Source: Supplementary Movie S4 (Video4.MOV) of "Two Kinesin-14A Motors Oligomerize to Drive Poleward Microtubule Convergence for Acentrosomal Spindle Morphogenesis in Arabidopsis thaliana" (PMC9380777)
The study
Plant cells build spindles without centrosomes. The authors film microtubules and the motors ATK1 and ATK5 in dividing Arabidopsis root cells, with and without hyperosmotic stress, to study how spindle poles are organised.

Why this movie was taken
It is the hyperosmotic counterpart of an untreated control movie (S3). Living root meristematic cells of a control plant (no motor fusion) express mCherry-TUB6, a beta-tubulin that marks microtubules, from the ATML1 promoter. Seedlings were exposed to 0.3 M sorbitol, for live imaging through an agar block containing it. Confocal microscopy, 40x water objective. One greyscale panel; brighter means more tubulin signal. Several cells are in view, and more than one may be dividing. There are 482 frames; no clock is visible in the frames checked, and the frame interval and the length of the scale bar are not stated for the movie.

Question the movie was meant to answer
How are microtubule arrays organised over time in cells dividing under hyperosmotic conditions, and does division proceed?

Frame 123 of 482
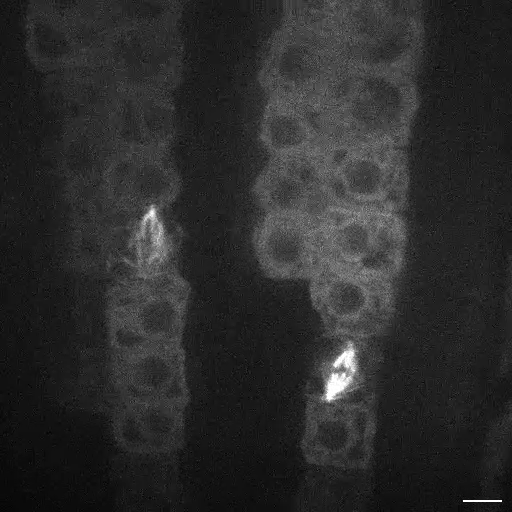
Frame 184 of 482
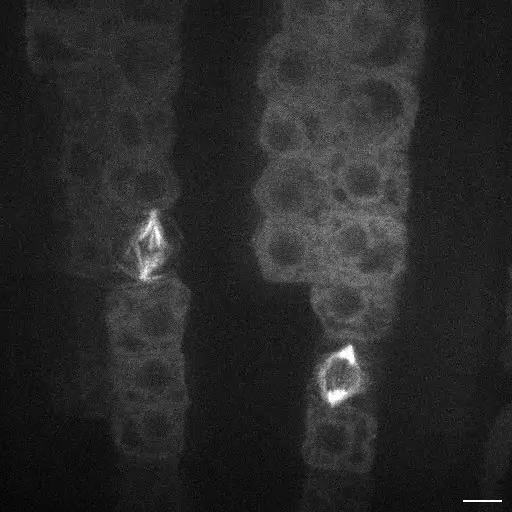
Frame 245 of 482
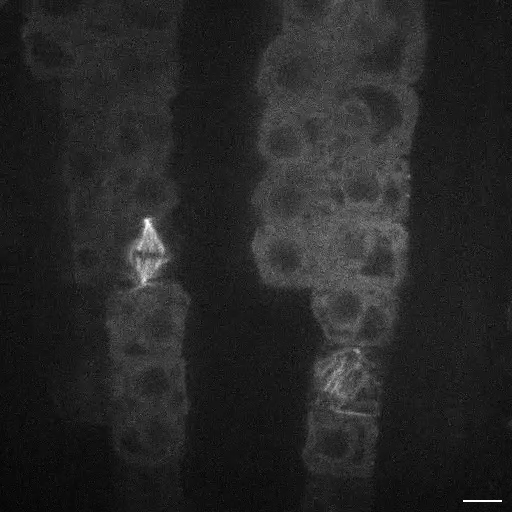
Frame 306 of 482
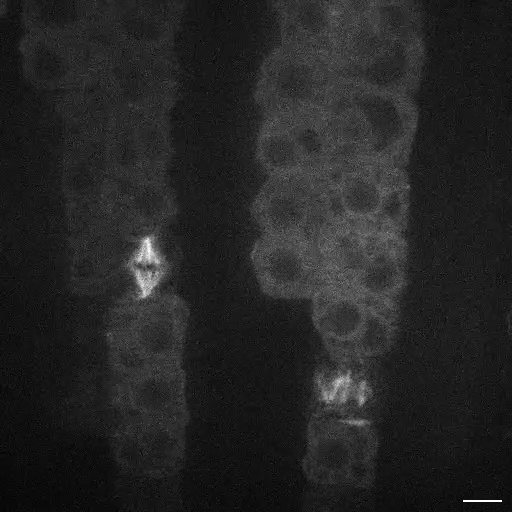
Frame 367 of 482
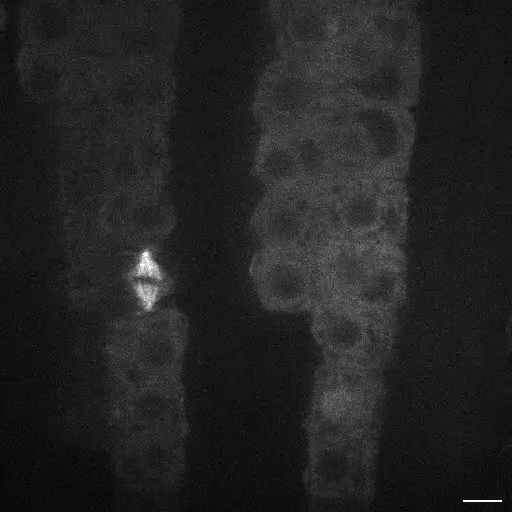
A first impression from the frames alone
Metaphase half-spindles converge to sharp points under sorbitol. Seen: both spindles taper to narrow ends, and the younger one becomes a nearly symmetrical pair of triangles around a dark plate. The earlier comparison with control movie S3 found a barrel with broad ends there. Established: acentrosomal plant spindles usually have broad poles, and minus-end-directed Kinesin-14s can gather microtubule minus ends. Inference: water loss may concentrate motors and crosslinkers, or change their binding, so that focusing outweighs the forces keeping poles broad. A smaller or narrower cell could also squeeze the poles. Two stressed cells against one control cell cannot exclude ordinary variation or tilt.

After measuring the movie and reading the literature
Sugar-solution stress sharpens plant spindle ends
In two of two Arabidopsis root cells filmed dividing in a water-withdrawing sorbitol solution, the spindles ended in sharp points instead of the broad ends seen in three of three untreated cells, a result the source paper already reports, shows with one of these same cells, and measures.

Several decisive tests cannot be run on this movie: 3D shape, wash-out of sorbitol, motor position in these cells, and pole widths in mutants. What can be judged is the shape.

Plant cells lack centrosomes, and their metaphase spindles are generally barrel-shaped (review). In this movie both dividing cells, two of two, instead form spindles with narrow ends around a dark plate. About 1 µm from the tip they are 1.7 µm wide, against 3.9 µm in the untreated Movie S3 cell and 3.8 and 5.0 µm in two more untreated cells, none of three being sharp. The older stressed cell began blunter, at 2.1 µm. Lengths assume a 5 µm bar.

Several measurements limit the claim. The tip-to-middle ratio overlaps between groups, because stressed spindles are slim throughout. Tip widths nearly touch at the strictest threshold. An untreated cell tapers just as much in prometaphase, so the difference lies in remaining tapered at metaphase (all). Unstressed leaf-cell spindles in another species can also be pointed.

The source paper reports this effect as a central result and cites this movie. Its Figure 3A sorbitol row is the younger cell itself, frame for frame at an inferred 15-second interval. Figure 3C shows a significant fall in its pole-width measure in fixed wild-type cells, which answers most of the concern about few cells.

The favoured cause is also the paper's: Kinesin-14A motors gather at the poles and pull microtubule ends together. Both motors form polar foci after sorbitol, and ATK5 fails to gather without ATK1, while ATK1 gathers without ATK5. But spindles without ATK1 are already broad before stress, so their breadth under sorbitol shows that ATK1 is required, not that sorbitol acts through it. Cells in the stressed files are also narrower, 9-11 against about 12.5 µm. That is less than the narrowing of the tips, and the stressed spindles are longer, so squeezing probably contributes but is unlikely to be the whole cause. A longer metaphase may help too. How water loss changes the motors is untested here and, in what I read, in the paper; the reader's idea that motors become concentrated remains inference.

In short, the sharpening is seen, its cause is only partly supported, and the finding is the paper's published result seen again. Nothing in it is left as new.

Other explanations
1. Squeeze by narrower cells. For: neighbouring cells in the stressed files are 9-11 µm wide against 12.4-13.0 µm in S3, and the stressed mid-spindle is about half as wide. Against: the cells are only about 15-30% narrower while tips are about 55% narrower; stressed spindles are longer (8 against 6 µm); motors relocate in the paper. One root each, so root-to-root variation is not excluded. About 13% as main cause; a contribution to slimming is likely.
2. Longer metaphase giving more time to focus. For: the paper puts anaphase near 100 min; the older cell sharpens with time. Against: the younger spindle is tapered from the first frames. Not tested by any unstressed arrested cell. About 7%.
3. Ordinary variation or tilt. For: 2 against 3 cells, one plane, mixed genotypes, overlapping ratios; unstressed N. benthamiana leaf spindles in Fig. 7 are also pointed, and unstressed eb1a/b/c spindles are focused. Against: the paper's wild-type FWHM drop. About 4%.
4. Focus, bleaching or threshold artefact. Against: same direction at three thresholds, no repeated frames. About 1%.

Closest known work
Nearest: PMC9380777 (opened, source paper). Same effect, same cell, measured in fixed populations, same motors proposed. Nothing of the stated finding is left as new; how water loss acts on the motors stays open there. It cites a glycerol effect on tobacco spindles (Liu et al. 1996; not opened, known only through this citation).
PMC4997046 (opened): maize dv1 Kinesin-14A is required for focused meiotic poles. Same motor class; no osmotic stress found.
PMC5371999 (opened): review; plant metaphase spindles are generally barrel-shaped and root spindles lacking ATK5 are less focused. No osmotic focusing found.

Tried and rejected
Two measurements with boxes that cut the spindles were discarded. Tip/mid ratio was tried as the main test and did not separate the groups cleanly; absolute tip width does at thresholds 0.25 and 0.35, barely at 0.5. The cell-width test did not exclude squeezing. Repeated frames and saturation were checked and do not explain the taper. The claim that the atk1 result rules out squeezing was withdrawn after Fig. 1B showed that atk1 poles are broad without stress. The literature searches showed no separate paper on osmotic focusing of plant spindles.

